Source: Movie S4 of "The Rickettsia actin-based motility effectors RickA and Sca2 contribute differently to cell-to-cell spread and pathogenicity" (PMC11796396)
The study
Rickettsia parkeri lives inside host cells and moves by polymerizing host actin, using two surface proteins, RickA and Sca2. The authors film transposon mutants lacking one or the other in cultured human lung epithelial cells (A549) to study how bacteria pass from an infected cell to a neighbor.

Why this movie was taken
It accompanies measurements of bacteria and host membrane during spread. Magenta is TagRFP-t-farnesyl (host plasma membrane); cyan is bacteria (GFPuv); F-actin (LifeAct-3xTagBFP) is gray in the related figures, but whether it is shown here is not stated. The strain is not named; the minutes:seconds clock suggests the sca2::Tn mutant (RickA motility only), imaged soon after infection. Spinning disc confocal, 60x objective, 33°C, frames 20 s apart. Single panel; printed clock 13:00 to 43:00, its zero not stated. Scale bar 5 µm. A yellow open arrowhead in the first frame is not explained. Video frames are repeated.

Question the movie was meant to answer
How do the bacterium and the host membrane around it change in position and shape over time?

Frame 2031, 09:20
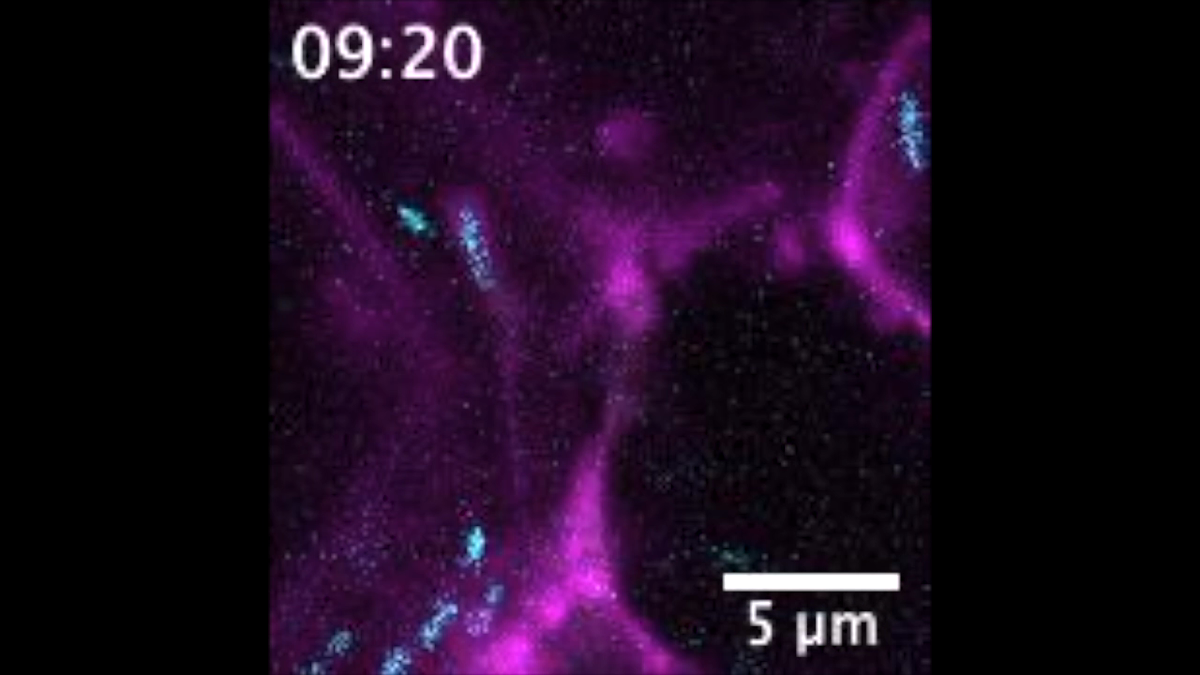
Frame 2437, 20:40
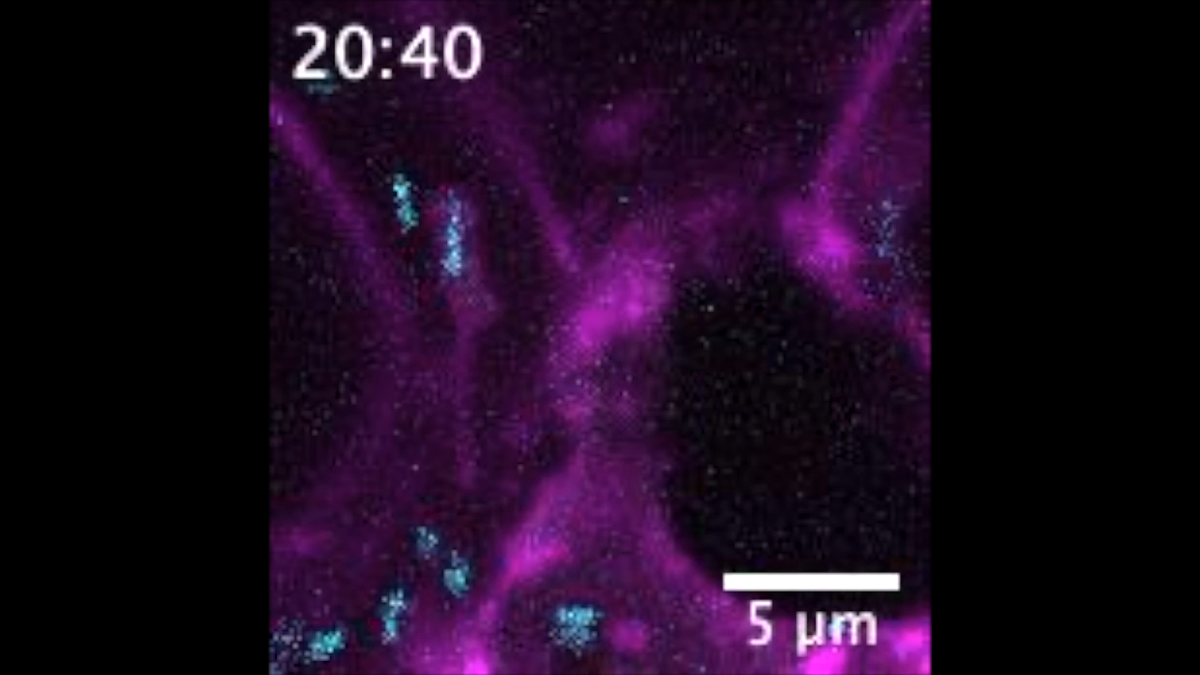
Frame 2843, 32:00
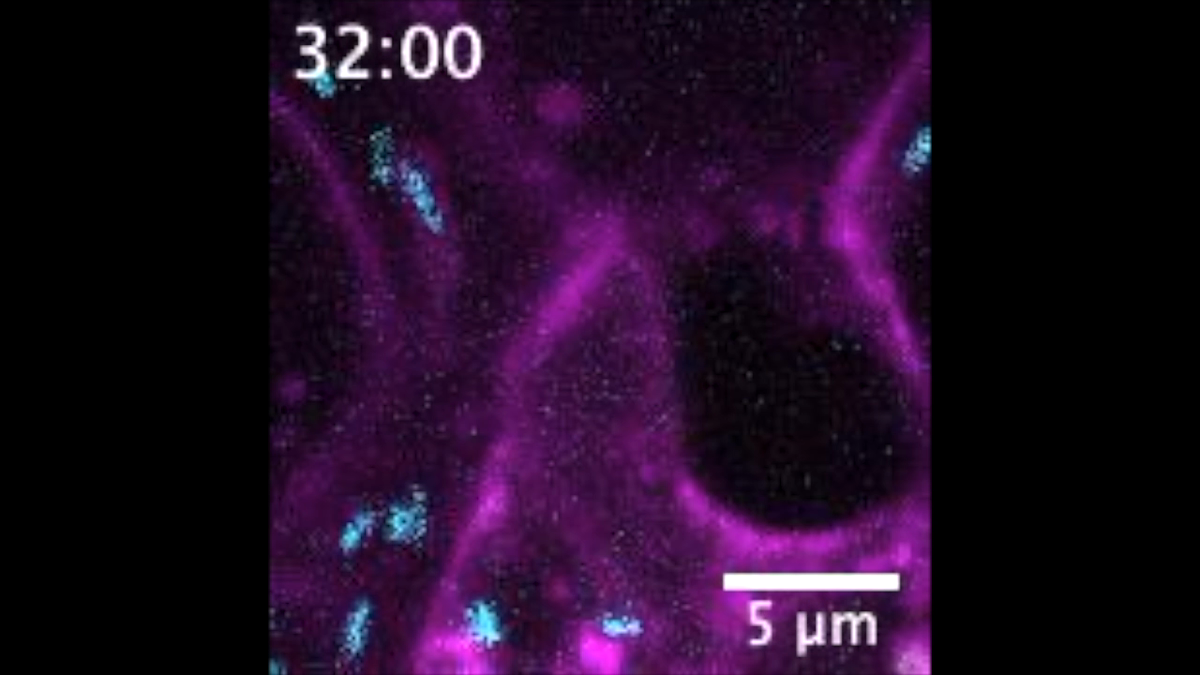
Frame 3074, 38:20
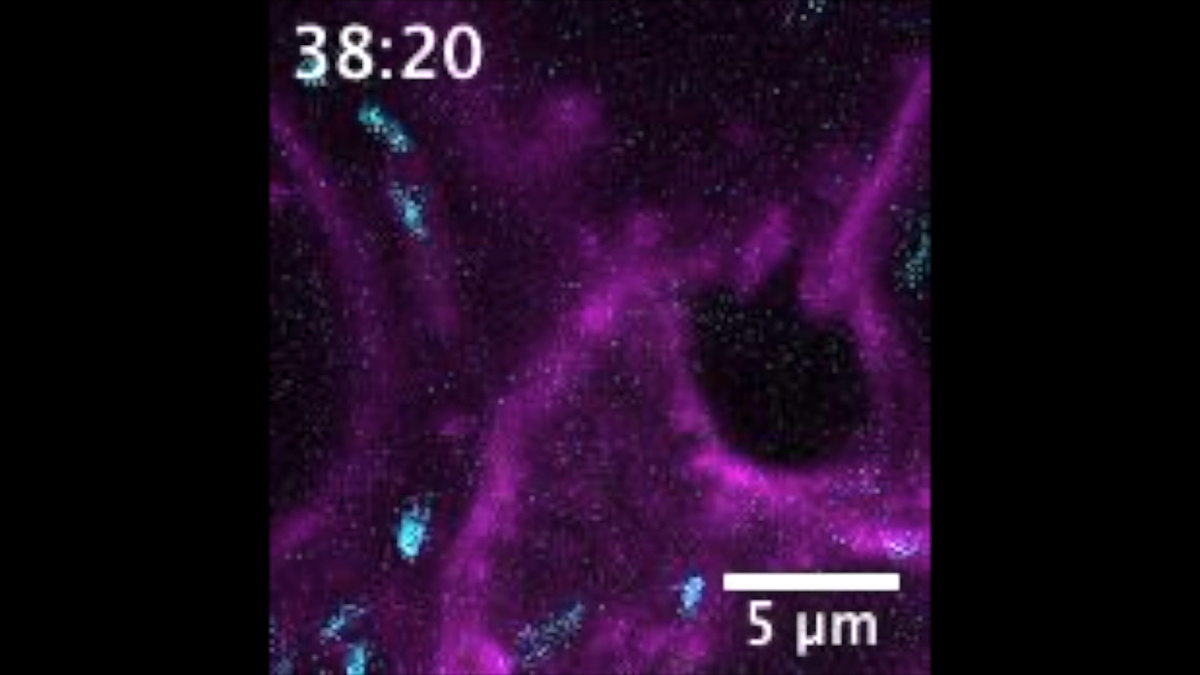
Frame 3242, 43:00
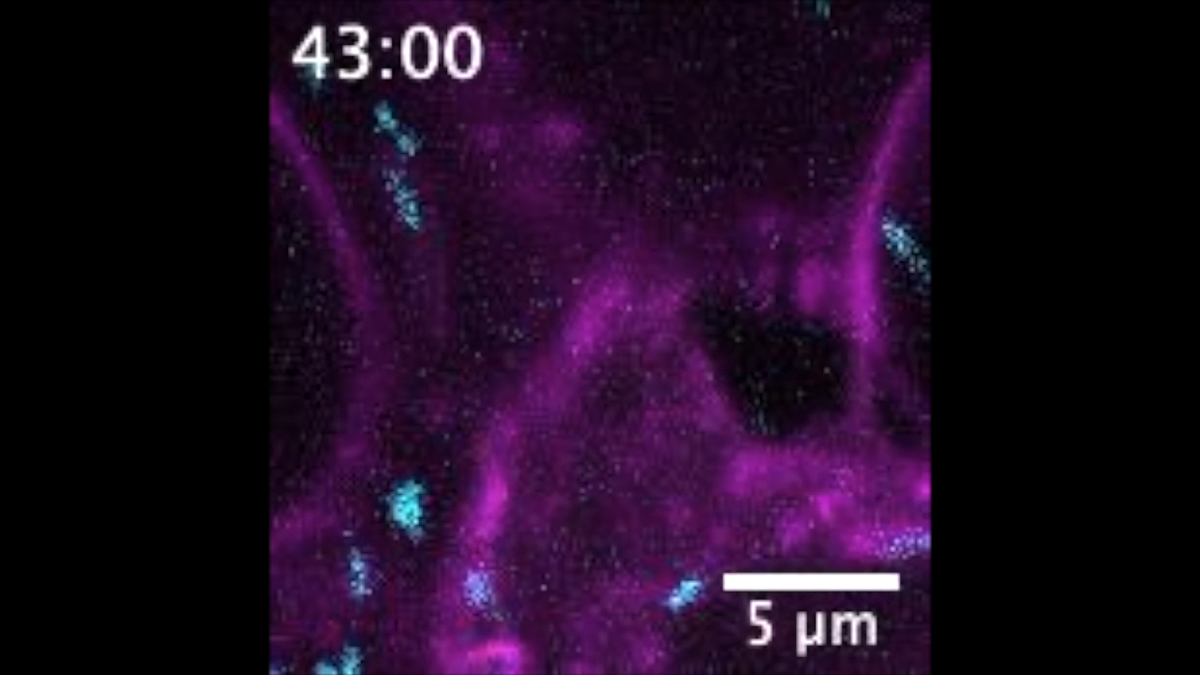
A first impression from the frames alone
The freed end of the tether travels slowly toward the bacterium instead of snapping back. Frames: the farnesyl-marked thread is about 6 µm long at 1:20:40, with its end already short of the donor border. The end moves about 4 µm toward the bacterium by about 1:31:00, leaving a 3-4 µm stub. The rod itself drifts about 1.5 µm, so the thread truly shortens. Established: a fluid membrane tube under tension with nothing holding it should retract within seconds. Inference: a shortening that takes minutes suggests that the recipient membrane clamps the thread, that residual cytoskeleton inside resists, or that membrane is taken up piece by piece. The remnant may therefore be actively processed after it is severed.

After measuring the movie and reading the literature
Membrane thread behind a bacterium shortens slowly
In one filmed event, the thin membrane thread trailing behind a bacterium that had been pushed into a neighbouring cell lost its visible link to the first cell and drew in over about ten minutes, although single-plane filming cannot show whether the thread had really been cut.

A bacterium driven by RickA pushes from a bright donor cell into a dim neighbour and becomes wrapped in donor membrane, joined to the donor by a thin thread. The reader says the thread's end is free by 1:20:40 and creeps toward the bacterium instead of snapping back. What cannot be shown comes first: there is one event, one focal plane and no view of a cut, so 'free' is an inference.

The creeping is there. Coat front to thread end falls from about 8.4 µm at 1:20-1:22 to 6.5 at 1:31 and 5.4 at 1:33, at about 0.24 µm/min, with no sudden step. A separate fit to the rod's own fluorescence gives a rear-to-end distance of 6.1 µm at 1:20-1:22 and 4.1 at 1:30-1:32, while rod length stays 1.9-2.1 µm. Rod tilt, drift and bleaching therefore do not explain it through 1:32. Between 1:22 and 1:30 the end position hardly depends on threshold; at 1:18-1:20 and 1:32 it does. About half of the end's travel is the bacterium moving.

Two facts change the reading. The gap to the donor opens at 1:14-1:18 mostly because the donor edge moves away; the end then waits until about 1:22. And the end is a round bulb, either a sealed tip or a tube running vertically, that stays 1.3-2.1 µm from the donor edge as that edge re-advances. An out-of-plane link remains possible and would remove the puzzle. Also against a simple story, total membrane signal in the plane falls by about 40%, so drawing into the pouch is not demonstrated.

That a free tube retracts within seconds is general knowledge, not tested here. In Movie S1 a protrusion shortens from 5.9 to 2.8 µm in 40 s at one threshold, but it is thick and actin-filled, not a matched control. None of the three other movies repeats the slow phase. Clamping, residual cytoskeleton and piecemeal uptake are all untested; the thread shows no strong actin core.

The paper uses this movie for oscillating protrusion length. The text read does not mention the tether's fate, Figs 2-4 do not show it, and the longest trace in Fig S1A ends near 8.5 µm without a fall. For Shigella, gradual disappearance of such a tether is already described, with Dynamin 2 at the neck before scission. This is one Rickettsia example of a known kind of event. The possibly new detail, a thread that stays with the bacterium and shortens over minutes, needs z-stacks and two membrane colours.

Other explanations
1. End still attached above or below the plane, its anchor sliding as the cells move (about 25-30%). For: the round bulb could be a tube seen end-on; the end parks for 5-8 min after the gap opens; it stays 1.3-2.1 µm from the donor border while that border re-advances. Against: no other link in plane; gap intensity 33-45 levels, near recipient background. It would explain the missing snap: the end was never free. Test needed: z-stack; not available.

2. The thread alone bends or tilts out of focus (about 10-15%). For: falling in-plane membrane sum; weaker contrast mid-thread at 1:18-1:20. Against: the end stays a sharp bulb with no dim stretch beyond it. Rod or whole-assembly tilt is not supported through 1:32; after 1:32 it remains possible.

3. Drift or rod motion only: rejected, distance measured from the rod itself.

4. Bleaching or display: rejected, thread contrast 27 at both 1:13 and 1:33.

5. Clamping or piecemeal uptake by the recipient: untestable here. No recipient-only label; no vesicles seen budding. A spot near the donor border at 1:23-1:34 is of unknown origin.

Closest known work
Nearest: PMC4786538 (opened in passages), Shigella review: vacuole-like protrusions stay linked to the donor by a membranous tether left by neck collapse, and live imaging suggested vacuoles form 'through the gradual disappearance of the membrane tether' (citing Dragoi and Agaisse 2015, not opened). Same: a thin tether lost gradually. Left as new: in Rickettsia, one event in which the visible end retreats toward the bacterium, with a rate.

PMC12165337 (opened in passages), Shigella: tether resolution needs PIK3C3; Dynamin 2 is at the neck, at the bacterial pole, just before scission; failed ones retract to the donor. Differs: here the thread stays with the bacterium.

PMC12421892 (opened in passages), Listeria with separately coloured donor and recipient membranes: resolution coincides with loss of the protrusion tail. Differs: no slow tail retraction in the passages read.

PMC5576516 and PMC9303997 (search abstracts only): friction-limited tubes, mechanism only.

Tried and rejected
A dynamic-programming trace jumped to the donor border and was replaced by a by-eye axis with automatic end detection. Tip calls before about 1:09 are noisy and not used. By-eye rod anchors suggested late foreshortening of the rod (2.9 to 1.9 µm); an independent GFP fit did not support it through 1:32, so I withdrew the claim that tilt explains the second half. The axis-free kymograph shows the retreat by eye, but its numeric threshold failed (null window held a neighbouring bacterium). A membrane budget was inconclusive. Tip calls at 1:18-1:20 and 1:32 are threshold-sensitive. Tests that could not be run: z-stack, recipient-only membrane label, laser cut, faster imaging.

